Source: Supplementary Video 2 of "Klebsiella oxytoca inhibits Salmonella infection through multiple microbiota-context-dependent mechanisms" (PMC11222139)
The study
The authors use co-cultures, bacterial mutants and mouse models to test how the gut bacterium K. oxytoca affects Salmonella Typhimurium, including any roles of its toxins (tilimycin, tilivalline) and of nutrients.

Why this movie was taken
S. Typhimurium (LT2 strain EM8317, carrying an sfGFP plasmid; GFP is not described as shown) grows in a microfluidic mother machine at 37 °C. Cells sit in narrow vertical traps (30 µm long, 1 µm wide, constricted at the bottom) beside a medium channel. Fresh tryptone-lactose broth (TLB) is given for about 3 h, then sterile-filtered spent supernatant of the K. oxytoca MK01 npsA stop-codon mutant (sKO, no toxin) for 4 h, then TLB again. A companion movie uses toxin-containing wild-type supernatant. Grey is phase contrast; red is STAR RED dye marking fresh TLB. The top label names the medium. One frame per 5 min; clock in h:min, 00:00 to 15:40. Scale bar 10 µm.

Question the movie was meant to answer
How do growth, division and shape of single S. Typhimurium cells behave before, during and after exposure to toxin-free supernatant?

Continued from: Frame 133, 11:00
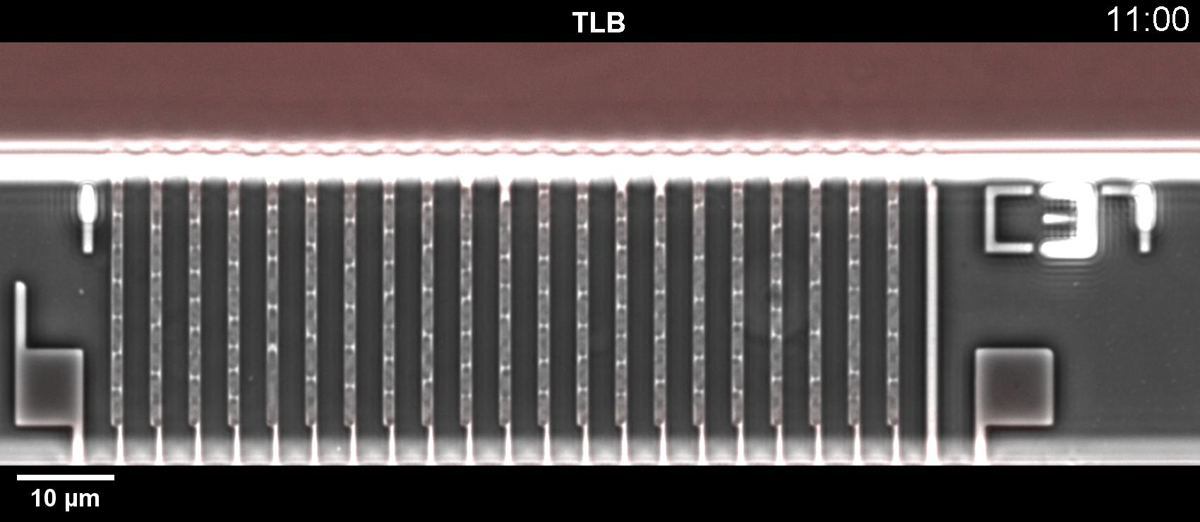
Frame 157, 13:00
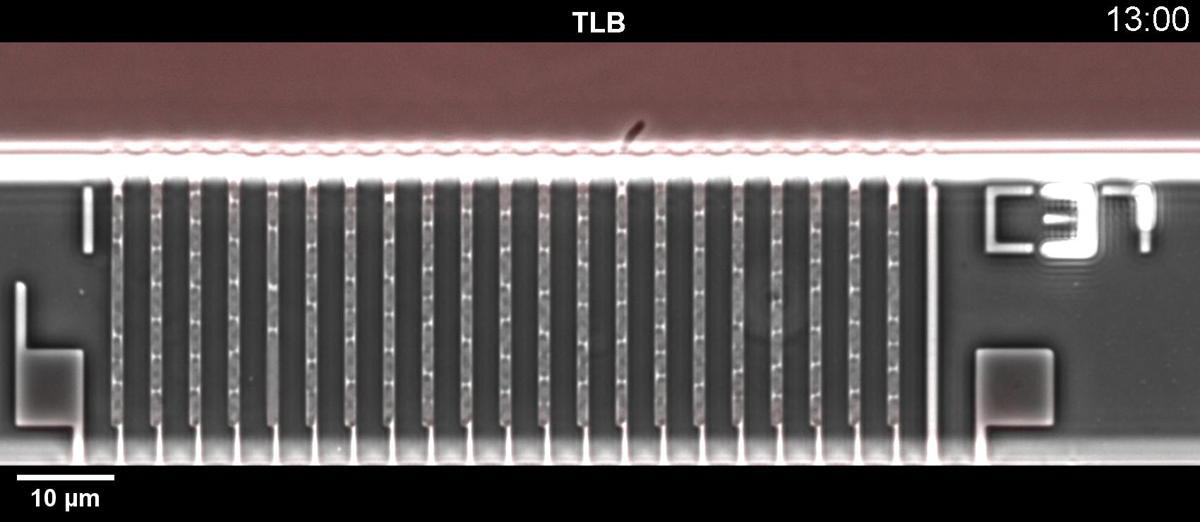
Most Salmonella lineages still grow fast in TLB, about six hours after leaving the supernatant, with the doubling time unchanged at about 28 min. Mouths that lose roughly 2 µm of cells refill within 20 min, and washed-out rods appear in the channel at 12:00, 12:20 and 13:00. Division occasionally lags: in one lineage a cell reaches about 11 µm near 11:40 and then divides, and in another a cell has reached nearly 10 µm at 13:00. Such rare long cells, also present before the supernatant, need not be a result of it.

In the exceptional lineage the undivided mother and the two cells next to her have arrested. The mother darkens abruptly at 11:15, with a bright spot near the closed end that fades by 11:40, then turns smooth and pale. She creeps from about 8.4 to 10.2 µm by about 12:40 and then stops; her two neighbours keep nearly fixed lengths of about 4.3 and 6 µm and are merely pushed outward. Abrupt changes in phase density in non-growing cells suggest death or leakage. Only the outermost cell, at the mouth, still elongates and divides. Neighbouring traps in the same medium thrive, so the cause is probably cell-intrinsic, such as inherited damage or prophage induction; these frames cannot distinguish them.

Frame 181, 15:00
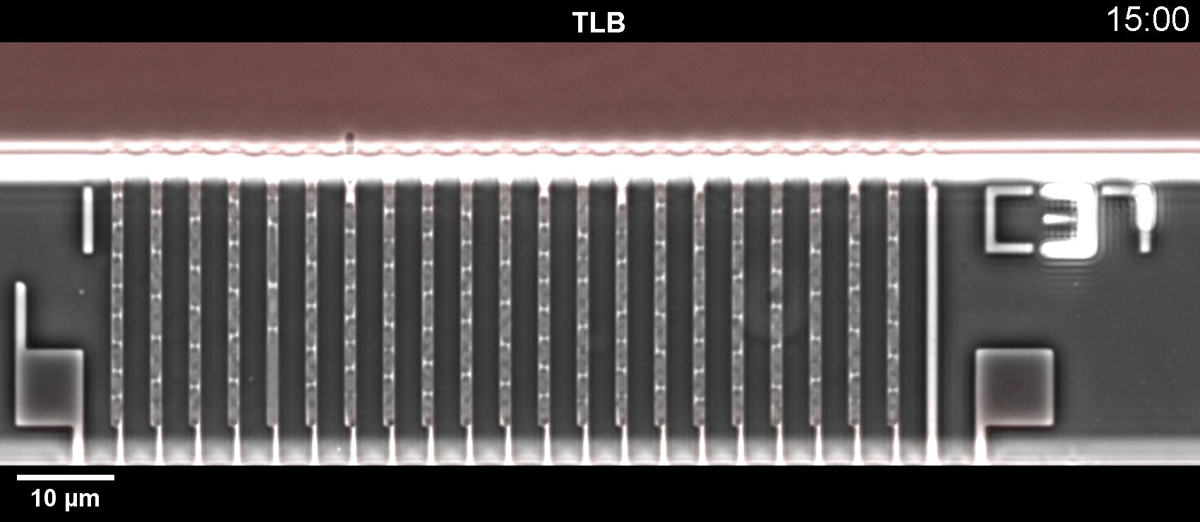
Nearly all the Salmonella lineages are still in fast, steady growth about eight hours after leaving the supernatant, so a delayed population-wide effect looks unlikely. The doubling time remains about 28 min, mouths left about 2-3 µm empty are mostly or fully refilled within 20 min, and most rods remain about 2.5-5 µm long without swelling. The long cell seen at 13:00 reaches about 11 µm at 13:05 and has left its lineage by about 13:25; ordinary short rods take its place. At 15:00 a rod lies in the channel directly beyond a lineage whose mouth has just emptied by 1-2 µm, probably its expelled outer cell.

In the exceptional lineage the mother, about 10 µm long, and the two cells beside her stay arrested; their junctions shift by no more than about 0.5 µm in these two hours. One neighbour abruptly turns paler near 14:00 and darker again near 14:55, and the other turns paler at 14:50, which favours dead or leaky cells over intact resting ones. At the mouth of the same trap, the outermost cell keeps elongating and sheds a daughter about every 25 min. It shares both medium and ancestry with the arrested cells, so nutrient supply cannot readily explain their arrest.

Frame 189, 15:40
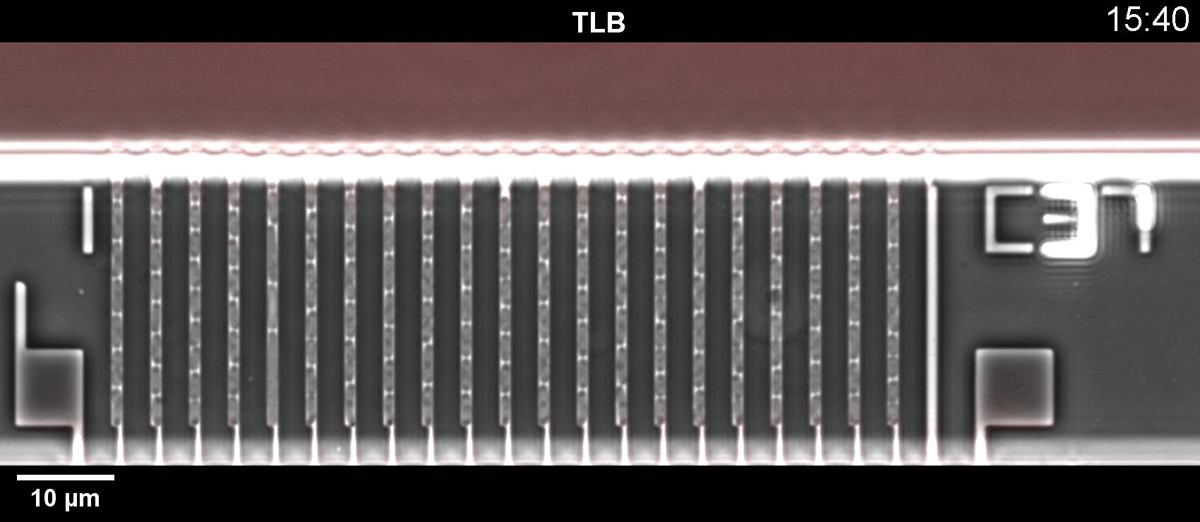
The Salmonella end the movie in fast, balanced growth, nearly nine hours after leaving the toxin-free supernatant. One lineage that stands about 2 µm empty at its mouth at 15:00 is full five minutes later. Its neighbour loses nearly 3 µm by 15:05 and refills by 15:15. Across the lineages the doubling time is about 28 min, the same as before the supernatant. Rods again span roughly 2.5-5 µm, so FtsZ-driven septation is keeping pace with elongation, and I see no new filaments or swelling.

In the exceptional lineage the inner cells stay smooth and pale with their junctions essentially fixed, while the outermost cell at its mouth still grows and divides.

Overall, the supernatant halted growth almost at once; the cells then slowly adapted to it and recovered quickly when TLB returned, without widespread filamentation or evident lysis during exposure. Nutrient depletion is the likeliest cause, though acidity or fermentation products could contribute. Any toxin-specific effect must be judged against the wild-type supernatant movie.

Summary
Salmonella Typhimurium lineages renew themselves in each trap: cells elongate, septate and push older sisters into the flow, so growth rate reflects the medium supplied. In fresh TLB (00:00-02:55), rods mostly 2.5-5 µm long doubled about every 28 min, with one filament near 10 µm. Toxin-free K. oxytoca supernatant arrived between 02:55 and 03:00, and by 03:05 elongation had fallen more than tenfold in every lineage. Growth and division stayed almost nil until about 04:40. Cells then sped up to a doubling time of 6-6.5 h by 06:10-06:55, and new septa reappeared late. Loss of amino acids or energy sources probably stalled existing ribosomes, with ppGpp limiting new ones; acidity or fermentation products could contribute. After TLB returned by 07:00, elongation reached about 40% of baseline within 5 min and full speed near 08:00. A burst of division at 07:15-07:30 briefly left shorter cells. Fast growth lasted to 15:40. A few cells became long, and in one lineage the mother and two neighbours arrested near 11:00.

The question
In toxin-free supernatant, single Salmonella stopped growing within about 5 min, scarcely divided for three hours, adapted to slow growth and stayed short and intact, apart from one innermost stretch of up to 8.6 µm that may hide a septum. With TLB back, all lineages resumed growth and division. The movie answers this clearly for growth, since all lineages agree, and fairly well for division and length, though tight septa can hide. Cell width is answered only weakly: paler, slanted rods hint at thinning. It cannot identify the limiting factor. In the companion wild-type supernatant movie growth also halts at the switch, but no comparable adaptation occurs, and after TLB returns junctions move only slightly, at best an 11-12 h doubling time. The immediate stop therefore needs no toxin, whereas the failure to adapt and recover goes with toxin-containing supernatant.

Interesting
First, the arrest and restart were both nearly instant, and adaptation took about two hours. E. coli shows similar immediate responses to spent and fresh broth [PMC9719910]. The timing is certain; retained ribosomes are a guess. A ribosomal reporter and ppGpp-deficient mutants would test it.

Second, division lagged growth in supernatant, then surged 15-30 min after TLB returned, cutting median length from about 3.6 to 2.6 µm. Cells may have finished replication while arrested and been poised to septate. Confidence in the burst is good, in its cause low; nucleoid and FtsZ-fluorescent labels would test it.

Third, rare cells elongated to 10-11 µm or more without dividing. One did so before the supernatant, so filaments alone do not show damage from it. In one lineage a filament was expelled at 09:55; the mother then stopped dividing, and she and two neighbours arrested near 11:00 and changed density abruptly, while the outermost cell kept dividing. Inherited DNA damage, prophage induction (LT2 carries several prophages) or chance death could explain this. The events are fairly certain, the cause unknown. SOS and prophage reporters, propidium iodide and never-starved controls would test these.

